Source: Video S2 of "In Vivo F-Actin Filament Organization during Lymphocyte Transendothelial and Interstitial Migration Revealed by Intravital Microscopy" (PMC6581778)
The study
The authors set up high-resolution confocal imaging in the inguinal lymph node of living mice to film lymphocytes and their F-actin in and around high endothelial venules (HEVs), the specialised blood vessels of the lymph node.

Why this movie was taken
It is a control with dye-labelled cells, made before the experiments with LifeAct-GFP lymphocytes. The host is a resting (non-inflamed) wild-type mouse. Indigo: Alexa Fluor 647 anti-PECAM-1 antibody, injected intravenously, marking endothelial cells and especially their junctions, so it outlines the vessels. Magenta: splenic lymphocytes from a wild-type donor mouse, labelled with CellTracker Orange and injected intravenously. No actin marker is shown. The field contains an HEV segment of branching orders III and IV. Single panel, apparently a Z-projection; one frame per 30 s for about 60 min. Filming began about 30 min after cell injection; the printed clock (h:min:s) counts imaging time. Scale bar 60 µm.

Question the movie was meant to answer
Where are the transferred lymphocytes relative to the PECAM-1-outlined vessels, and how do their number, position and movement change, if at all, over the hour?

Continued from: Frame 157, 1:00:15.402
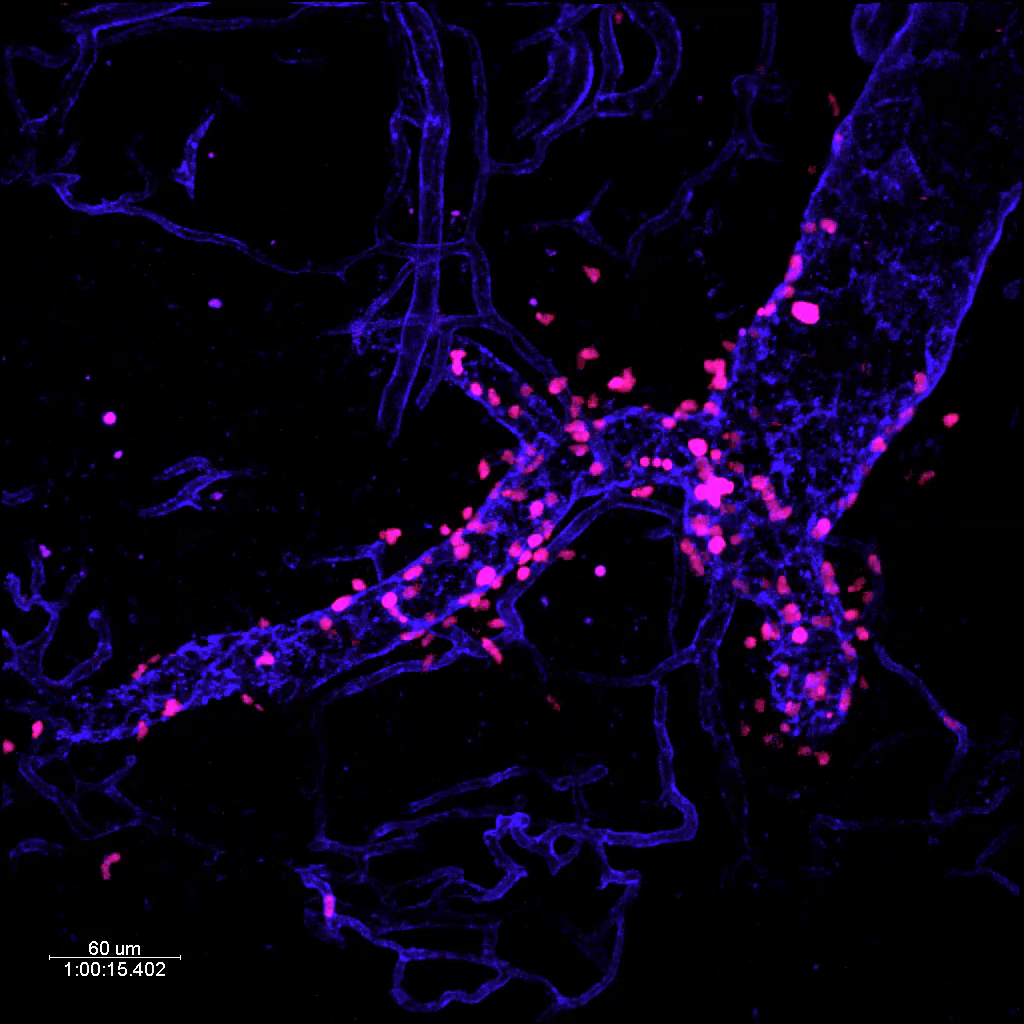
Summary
The lymph node recruits blood lymphocytes through HEVs. From other work, cells roll via L-selectin, receive a CCL21–CCR7 signal, arrest through LFA-1, crawl and cross the wall [PMC8487881]. At 0:00:33, about 30 min after transfer, about fifteen labelled objects overlay the PECAM-1-lined network. By 0:23:51, many dim, irregular cells had accumulated in the junction and side branches, while files of bright round cells, probably rollers, appeared and cleared within a frame or two. Arrest ranged from a minute or so to the full hour.

From about 0:26, cells without obvious antibody signal lay outside the walls. One moved at about 6 to 8 µm/min by 0:29:49, indicating active migration. Exit became apparent beside the connecting branch by 0:39, where one cell straddled the wall for two to three minutes before lying free, beyond the lower branch's tip from 0:43 and along the long side branch by 0:49. Another cell left the junction along a small capillary at about 0:40. At 1:00:15, cells densely occupied and surrounded the branches while capture continued. The vessels kept their overall layout throughout, and capillaries held few labelled cells.

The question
Largely answered for position and number, partly for movement. Transferred cells began mostly over the HEV (0:00:33), filled its junction and branches (0:23:51), then also occupied nearby parenchyma (0:33:48, 0:53:38, 1:00:15). Objects over the vessels rose from about fifteen to roughly 110 by 0:24, stayed near that level until about 0:43, then rose to roughly 140 to 150. Objects outside rose from three static spots to nearly forty, so most cells were still at the vessels when filming ended. Files count single rollers several times, so these numbers are approximate. Movement diversified from mainly rolling or arrest to include crawling, shape change and stop-and-go migration, with some cells turning back toward the wall. About two thirds of the outside objects lay within 30 µm of the HEV at the end, and several of the rest were static spots or cells in capillaries.

Z-projection cannot separate lumen, wall and perivascular space, so no crossing was followed from lumen to parenchyma, and 30 s sampling blurs rolling cells' identities. Exit is therefore strongly inferred, and its rate remains unknown.

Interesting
1. Adherent cells concentrate in the junction and side branches, while the upper wide venule mainly carries passing cells; the few that stop there mostly creep downstream and leave within minutes. Endothelial addressin or CCL21, or shear, may differ between segments. The pattern is fairly clear, its cause unknown. Staining for these molecules and measuring flow in the same segments would test it.

2. Outside cells cluster beside the connecting branch and the lower tip, suggesting shared exit sites, as reported for HEV endothelium and its stromal sheath [PMC9715433]. The flat number over the vessels while outside cells increased may mean that capture and exit were nearly balanced for some 20 min. Confidence is moderate, because projection or movement in depth could create clusters. Faster volumetric imaging with a basement-membrane or pericyte label could show whether successive cells use one gap.

3. Two large, very bright cells stay for the hour, and a smaller one holds at a capillary inlet of the long side branch. The large venule cell changes shape repeatedly and slides about 10 µm, while the junction cell stays fixed, its lobes probably reflecting neighbours. They may be lymphocytes that fail to cross, touching pairs, or other splenic leukocytes. Long retention is clear, but identity is uncertain. Transferring sorted, separately labelled subsets would identify them, and acute LFA-1 blockade would test adhesion.

